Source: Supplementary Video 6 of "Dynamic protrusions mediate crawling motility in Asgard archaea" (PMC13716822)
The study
The authors set up oxygen-free live-cell microscopy of two cultivated Asgard archaea and follow the shape and behaviour of cells on glass. Previously described cells have a central cell body with thin protrusions.

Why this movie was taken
It gives example recordings of Candidatus Lokiarchaeum ossiferum from an enrichment culture, which also contains bacteria and other partner organisms, so not every object need be L. ossiferum. Cells are unstained and no inhibitor is mentioned. There are four separate recordings: two small panels stacked at left, and two larger panels at centre and right. Top left appears to be phase contrast (2 s per frame); the other three appear to be differential interference contrast (60 s per frame), judging from their look and clocks. Each panel has its own clock, which reads as h:min:s although labelled min: last readings are 2 min 38 s (top left), 59 min (bottom left) and 2 h 19 min (centre and right). Panels therefore run at different real speeds. Scale bars 5 µm; magnification differs.

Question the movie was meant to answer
Does the position of the cell body change over time, and if so, how, and what do the protrusions do meanwhile?

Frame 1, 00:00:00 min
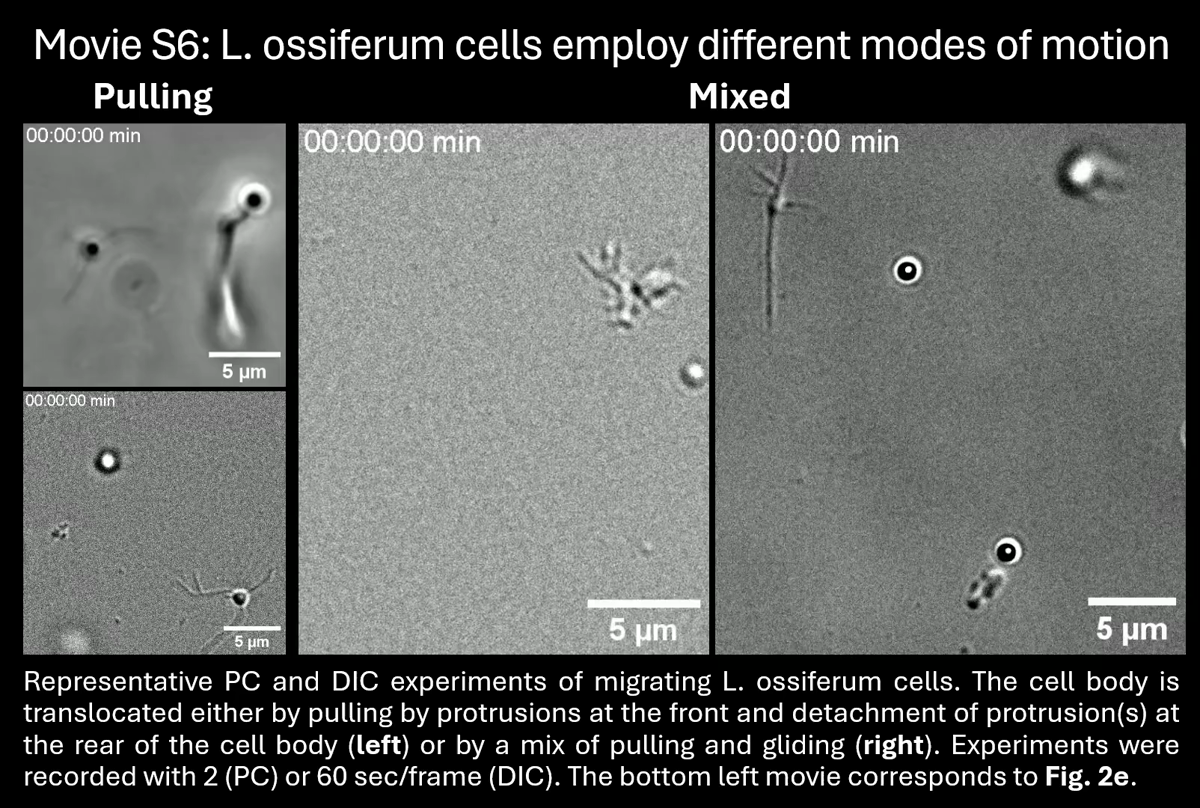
Each *L. ossiferum* cell is a small body, roughly a micrometre across, that extends thin and sometimes branched protrusions over the glass. Earlier work on this species found filaments of an archaeal actin, Lokiactin, in the body and the protrusions. Its genome also encodes relatives of eukaryotic actin regulators. These cells are unstained, so contrast shows only shape, and any role for actin in movement here is a guess. The recordings ask whether the body travels and whether protrusions carry it. A protrusion anchored ahead could shorten and pull the body if rear attachments let go; the authors' caption proposes this, plus gliding in the two larger panels.

All four cells start already extended. The phase-contrast cell has a compact body with fine processes leaving in different directions, and the cell below it spreads branched arms to both sides of its body, with a fainter one trailing away. The central cell is a tight cluster of short branches without a distinct round body. The right-hand cell is strongly polarised, with one straight protrusion about 7 µm long opposite several shorter ones. If both ends adhere, such arms would hold the body under opposing tension, but one frame cannot show attachment, force or direction. The smooth spheres without protrusions may be partner organisms or rounded cells.

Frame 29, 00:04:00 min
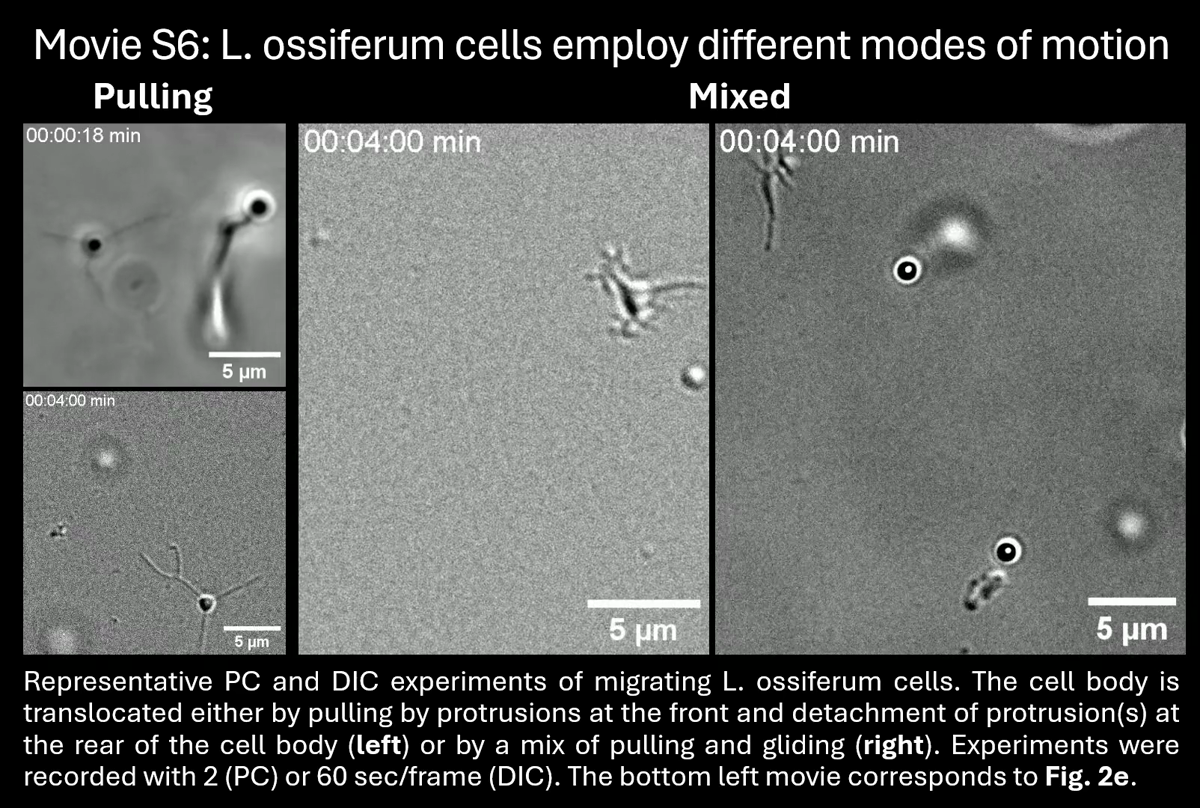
The cells are migrating under their own power, and the left DIC cell gives the clearest evidence. Its branched leading arm reaches further ahead within the first minute. The body then follows mostly between 2 and 3 min, travelling about 3 µm in all, while nearby debris stays put. The opposite arm lengthens as its tip barely moves, so it probably remains anchored. This order fits a front grip followed by pulling, although the leading arm shows little net shortening and force cannot be seen.

The right-hand cell moves away from its long protrusion, whose tip comes in by about 4.5 µm while the branch point advances roughly 2 µm. The arm therefore shortens, after extending slightly at first, consistent with rear release and retraction. The fixed spheres beside it rule out stage drift. The central cell sends out a long process at 2–3 min, withdraws it by 4 min and extends one elsewhere, with little net travel. Over only 18 s, the phase-contrast cell swings its fine processes but its body hardly moves.

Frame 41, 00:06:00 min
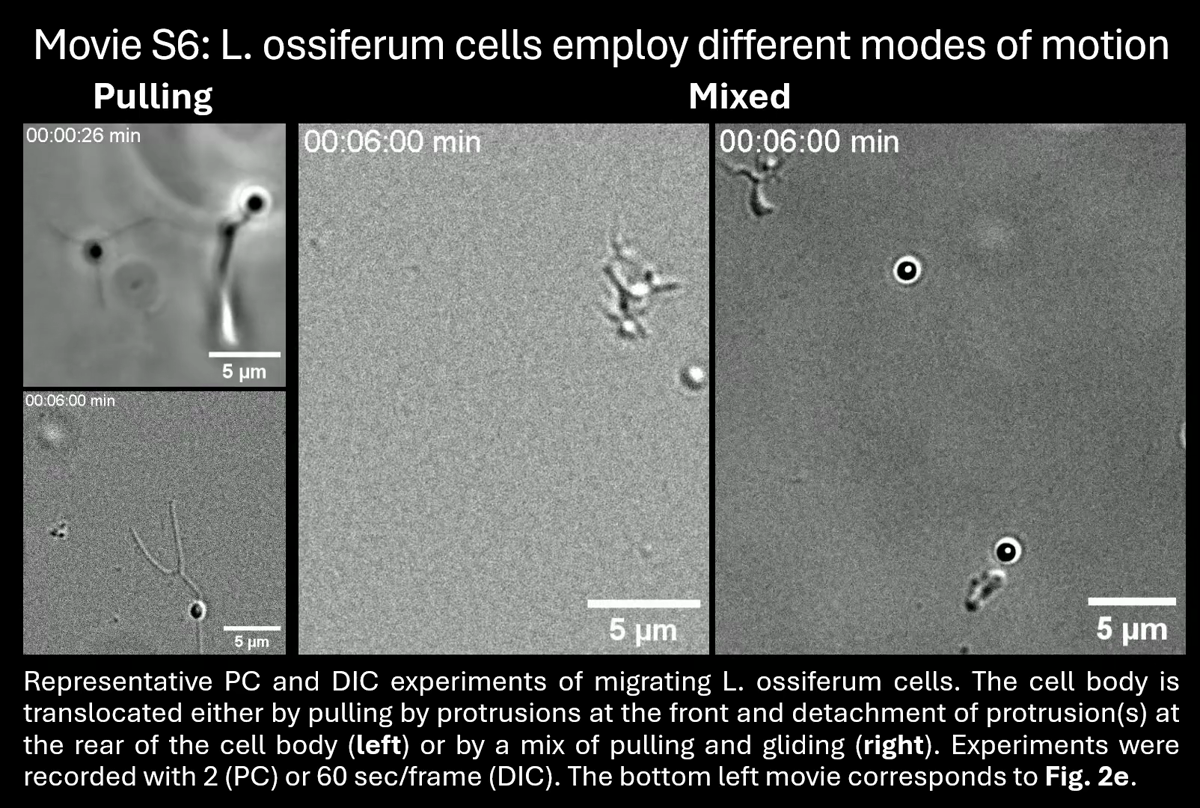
The left DIC cell has given up the arm behind it, the step that was missing from the pulling sequence. The opposite arm, probably anchored until now, is gone by 5 min, and the body has shifted about 1 µm toward the fork. Between 5 and 6 min the body slips back about 0.7 µm toward its remaining lower process, although both fork branches have grown (one by about 3 µm since 4 min). So losing one rear arm does not make the body spring forward; the lower process probably still restrains it and may pull it back. Minute sampling cannot separate detachment from active retraction.

The right-hand cell retracts its trailing arm in a burst: the tip is nearly still until 5 min, then comes in about 2 µm by 6 min, leaving a thick stump, perhaps as membrane and cytoplasm flow back. The central cell shortens its new long process and rearranges its branches, without clear travel. The phase-contrast body moves about 0.5 µm toward its straightened lower process while its side processes bend, suggesting tension.

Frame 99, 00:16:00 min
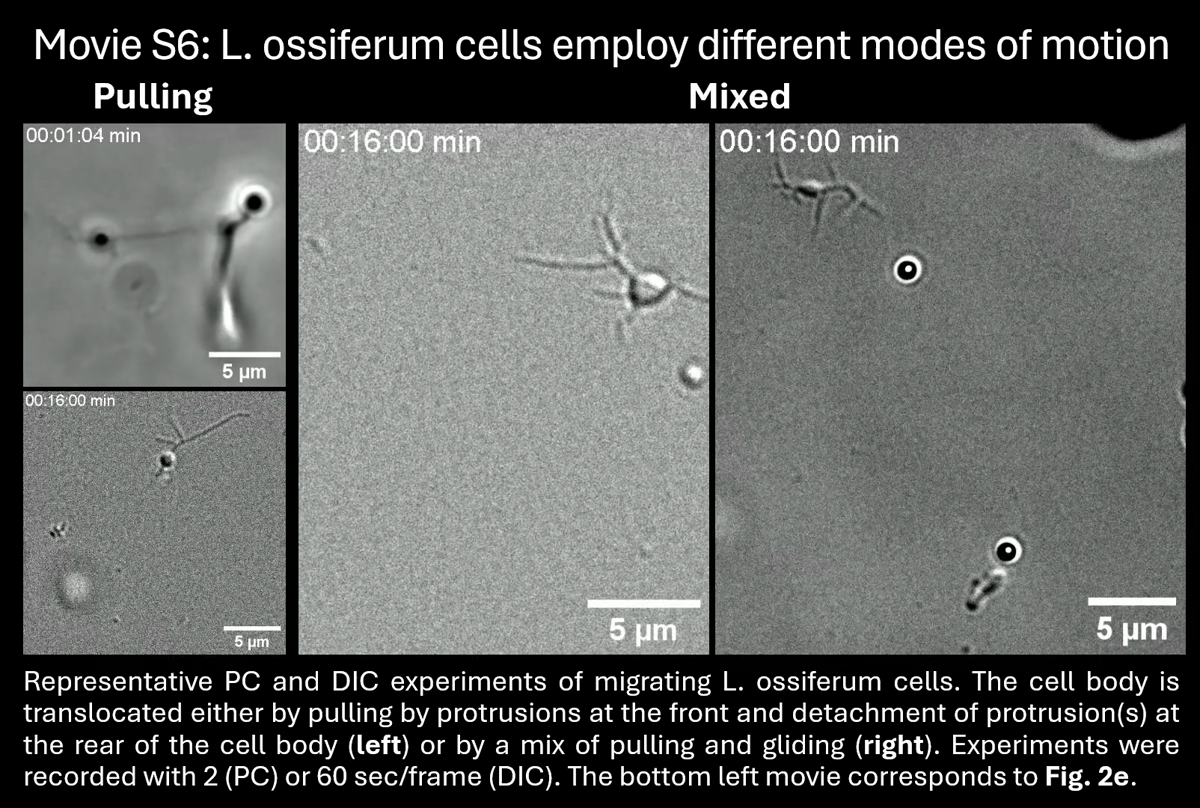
The cells now give stronger evidence that their protrusions carry tension. In the phase-contrast cell, the lower process draws the body down and bends the two side processes into a shallow V. That process is last visible at 46 s, and by 52 s the body has moved back by about 1.3 µm while the side processes straighten. This fits recoil after a lost anchor, though active shortening could do the same.

The left DIC cell travels about 13 µm. Its lower process is reduced to a short tail by 8 min, supporting the idea that it held the body back. The body then jumps about 4 µm by 9 min, taking up the stalk to the fork. The fork arms also reach forward and splay, so shortening is not the whole story. By 16 min one arm is largely lost and the body shifts toward the survivor, probably resolving a tug-of-war.

The right-hand cell absorbs its stump, extends a new process by 11 min, then shifts about 1.5–2 µm that way. The central cell gathers into a compact wedge-shaped body by 16 min; its long processes extend and retract with little net travel.

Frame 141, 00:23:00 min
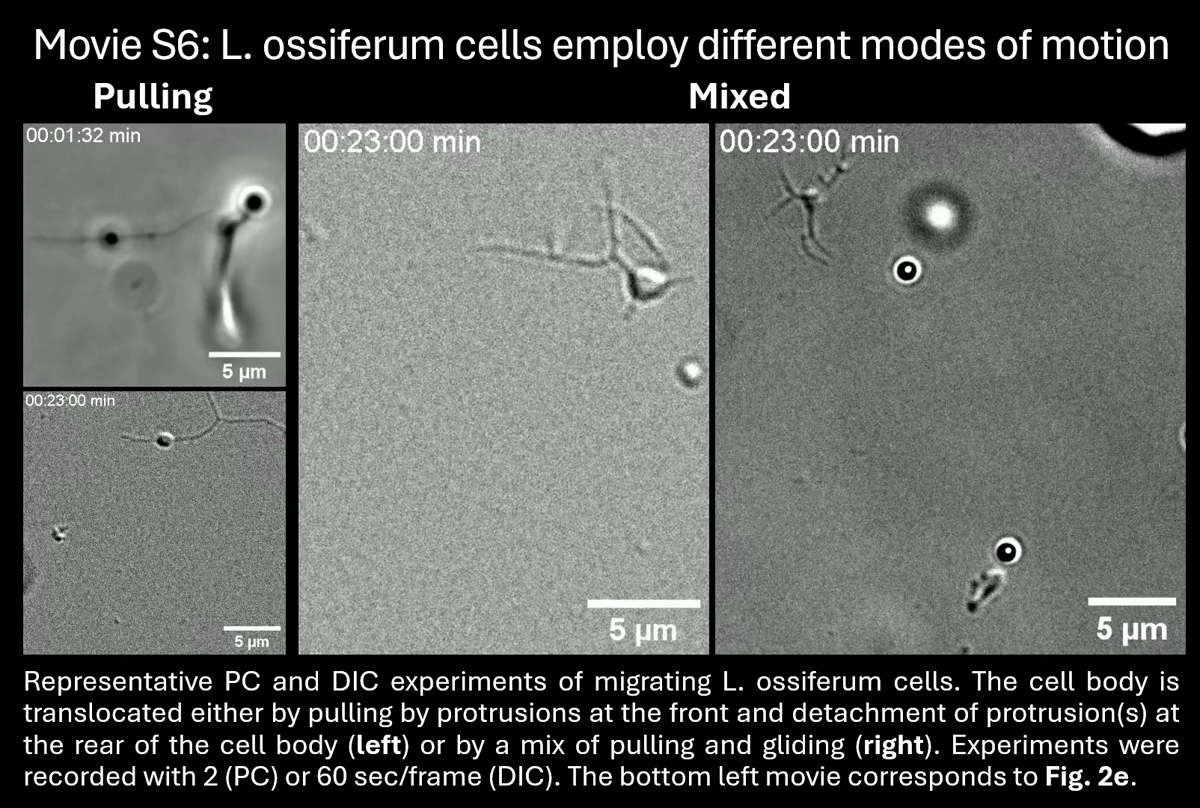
The left DIC cell is caught between three processes, and giving up one lets its body settle between the other two. By 17 min its tail has straightened and lengthened from about 1 to 2 µm as the body slips back about 1.2 µm, and the body stays low until 19 min, hanging below the junction of two spreading arms. By 20 min the tail has shrunk to a faint remnant and the body has risen about 1.7 µm toward the line of those arms. A last stub stays until 22 min; by 23 min it is gone and the body, about 0.7 µm further up, lies in that line. Stepwise rise as a tether weakens is what tension predicts, although active retraction is also possible. The phase-contrast body, still for about 20 s, moves about 0.7 µm toward its longer side process between 1:26 and 1:32, with no visible loss of the opposite one.

Protrusion turnover alone does not move a cell. The central cell lengthens its left and upper arms and shortens its opposite one, with almost no net travel. The right-hand cell extends a process about 5 µm by 17 min, withdraws it within a minute, then grows a forked one elsewhere, turning its axis while barely relocating. Neither shows clear gliding here.

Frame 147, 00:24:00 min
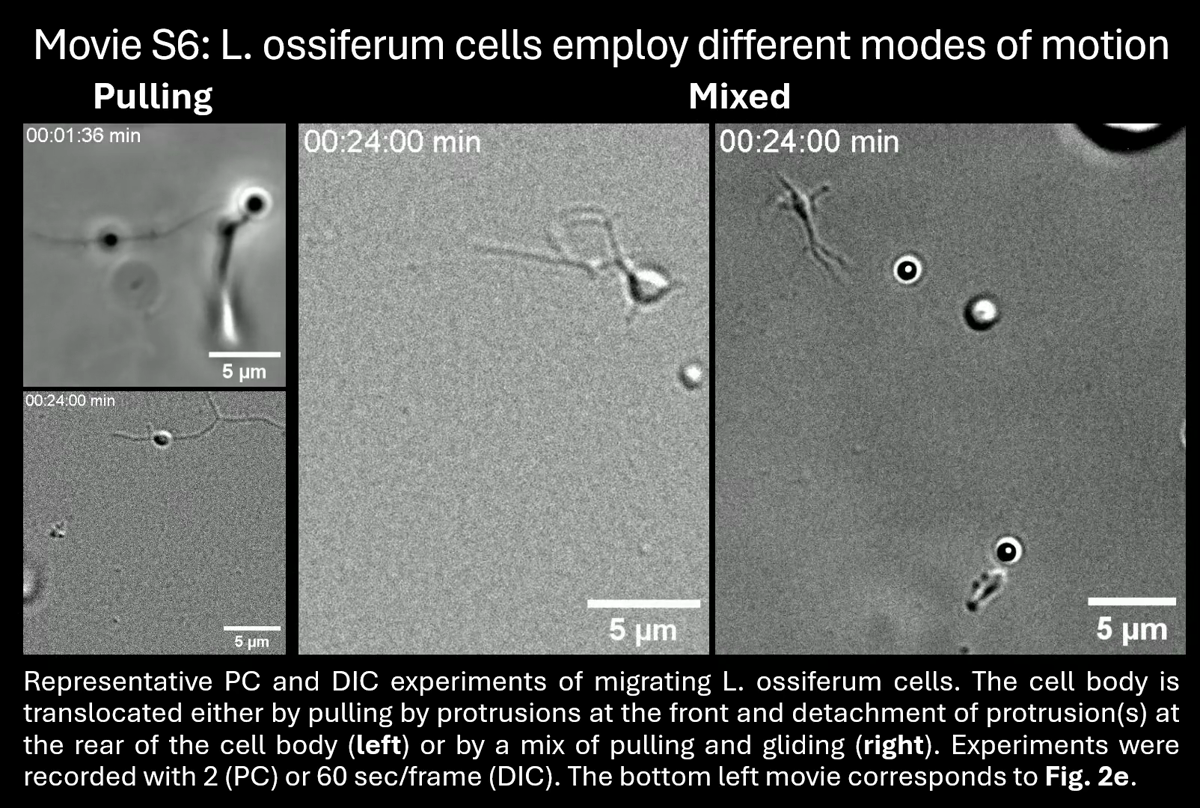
Losing the outer hold of one arm does not move the central cell, which separates remodelling of protrusions from transport of the body. Its upright arm has folded over into a hook within one minute, and the second strand that ran from the body to this arm is no longer distinct. A curved arm like this is probably slack, as if its tip had let go, although active bending or regrowth in a new direction is possible. The body stays within about 0.3 µm while the long left arm keeps its reach, so the remaining contacts probably hold it.

The right-hand cell shifts its polarity: the beaded upper-right arm shortens by about 1 µm, the lower forked process reaches roughly 1 µm further, and the junction moves about 0.5 µm the same way. That fits give at one side and growth at the other, without showing which drives the shift.

The left DIC cell lengthens its outer arm slightly and its body barely moves; over 4 s the phase-contrast body stays put.

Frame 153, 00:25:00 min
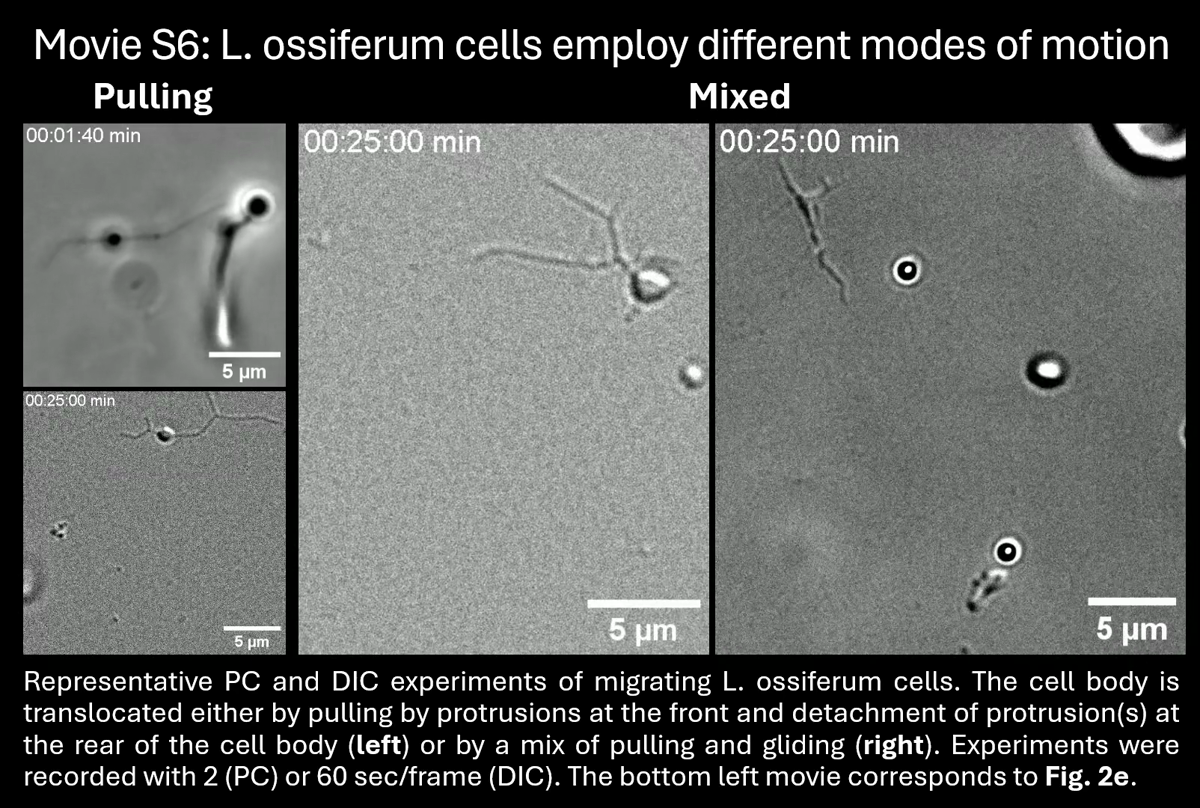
The central cell keeps the arm that seemed to have let go. Between 24 and 25 min its hook opens into a nearly straight process of similar length, still kinked at the old bend. Unfolding of a flexible arm, perhaps with re-attachment, therefore fits better than new growth. The body stays put, so straightening the arm does not by itself pull it.

The left DIC body advances about 0.5 µm toward its fork while the outer arm's tip follows by a similar amount. That fits a weakened rear hold, though a short side branch appears on this arm. In the phase-contrast cell, the outer left process bends sideways within 2 s, probably after losing its grip; the tiny body shift is shared by the neighbouring sphere, so it is not evidence of pulling.

The right-hand cell elongates along its axis: its lower fork becomes one process reaching about 1 µm further, and its upper-left arm extends too. With growth at both ends, the centre barely moves. A nearby sphere drifts about 5 µm, so liquid flow could also sway unattached arms.

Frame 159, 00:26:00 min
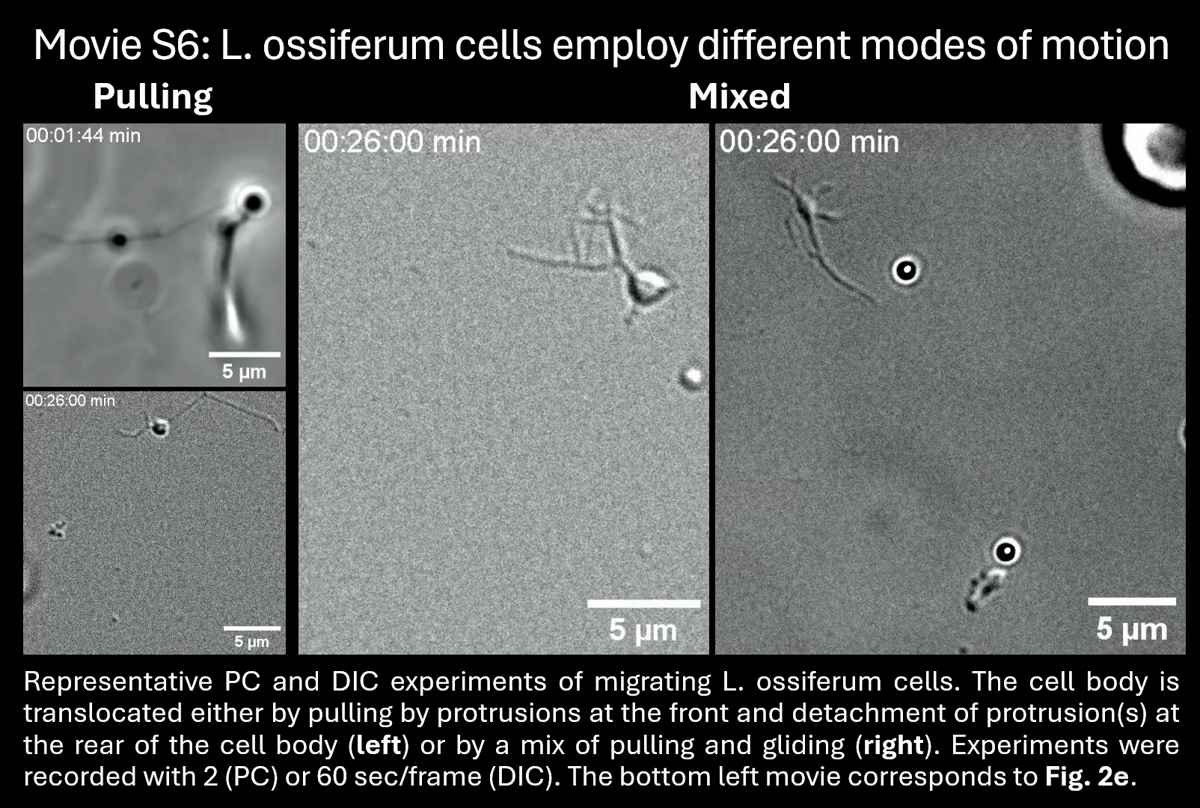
The left DIC cell gives another sign of tension in its fork. The junction shifts about 2 µm toward the fork's upper arm, and the kinked stalk becomes a nearly straight line to the body. The body moves only about 0.5 µm that way and sits slightly closer to its outer arm, which holds its place. This fits pulling by the upper arm, probably with slack in the stalk taken up first, but that arm is at the edge of view, so its shortening cannot be confirmed.

The central cell loses the long outer part of its reopened arm, leaving a tuft of short branches and fine strands, while its left arm shortens by about 1.5 µm. The body stays put. The strands may be new branches, or one arm moving during exposure.

The right-hand cell's lower process sweeps nearly 2 µm sideways, side strands appear, and its centre barely moves.

The phase-contrast cell's bent process straightens within 4 s, so the bend was reversible and weakens my earlier inference of lost grip.

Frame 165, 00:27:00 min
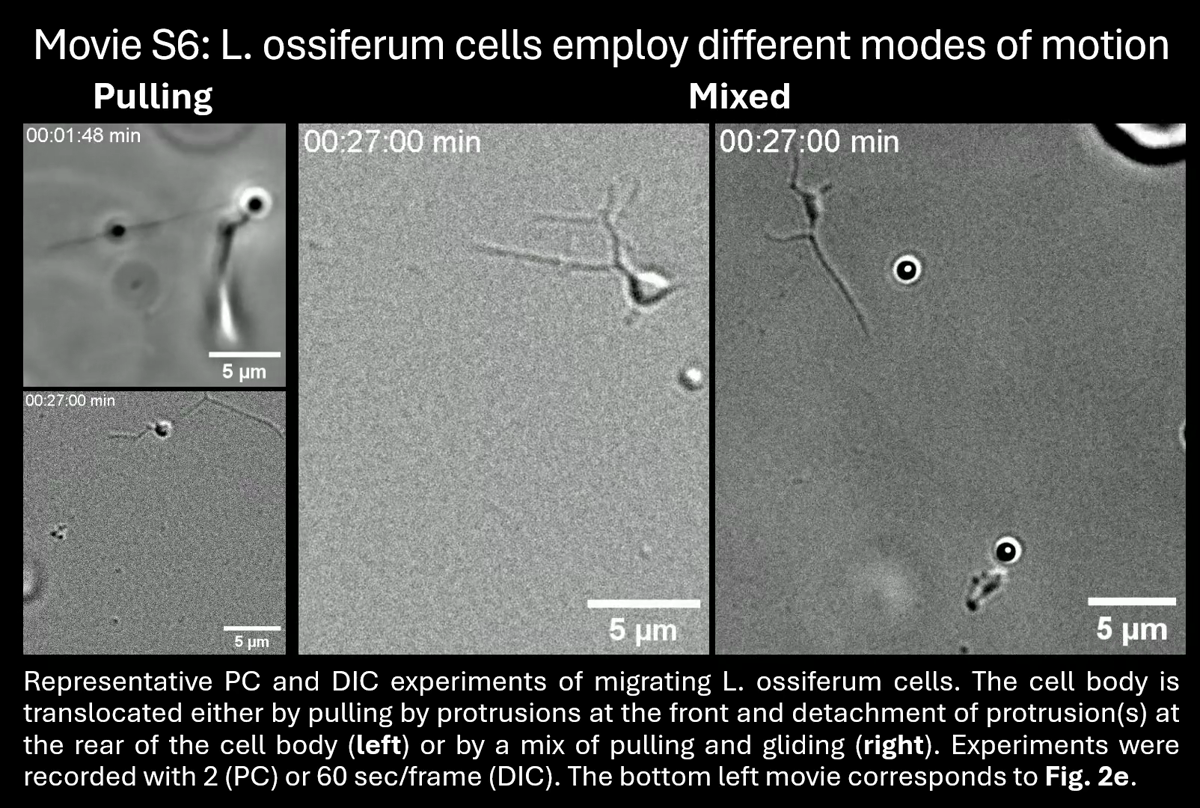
The phase-contrast cell straightens between its two opposite processes, as if both were drawn taut. Within 2 s its body rises about 0.6 µm into a nearly straight line with them, while the neighbouring sphere stays put, so this is not stage drift. Tension would do this, but the outer process swings the other way, so liquid flow or passive sway is possible.

The right-hand cell elongates along a clearer axis. Its lower process straightens and its tip shifts about 2 µm, mostly further away; the upper process also reaches out, and the right-hand twigs shorten. A strand beside the lower process is replaced by a side branch at right angles, probably the same branch swung out. The body shifts only about 0.5 µm.

The central cell regrows its left arm by about 1.5 µm, recovering what it had just lost, and its upper tuft now carries a parallel branch. Its body, like that of the left DIC cell, barely moves, so growth continues without transport.

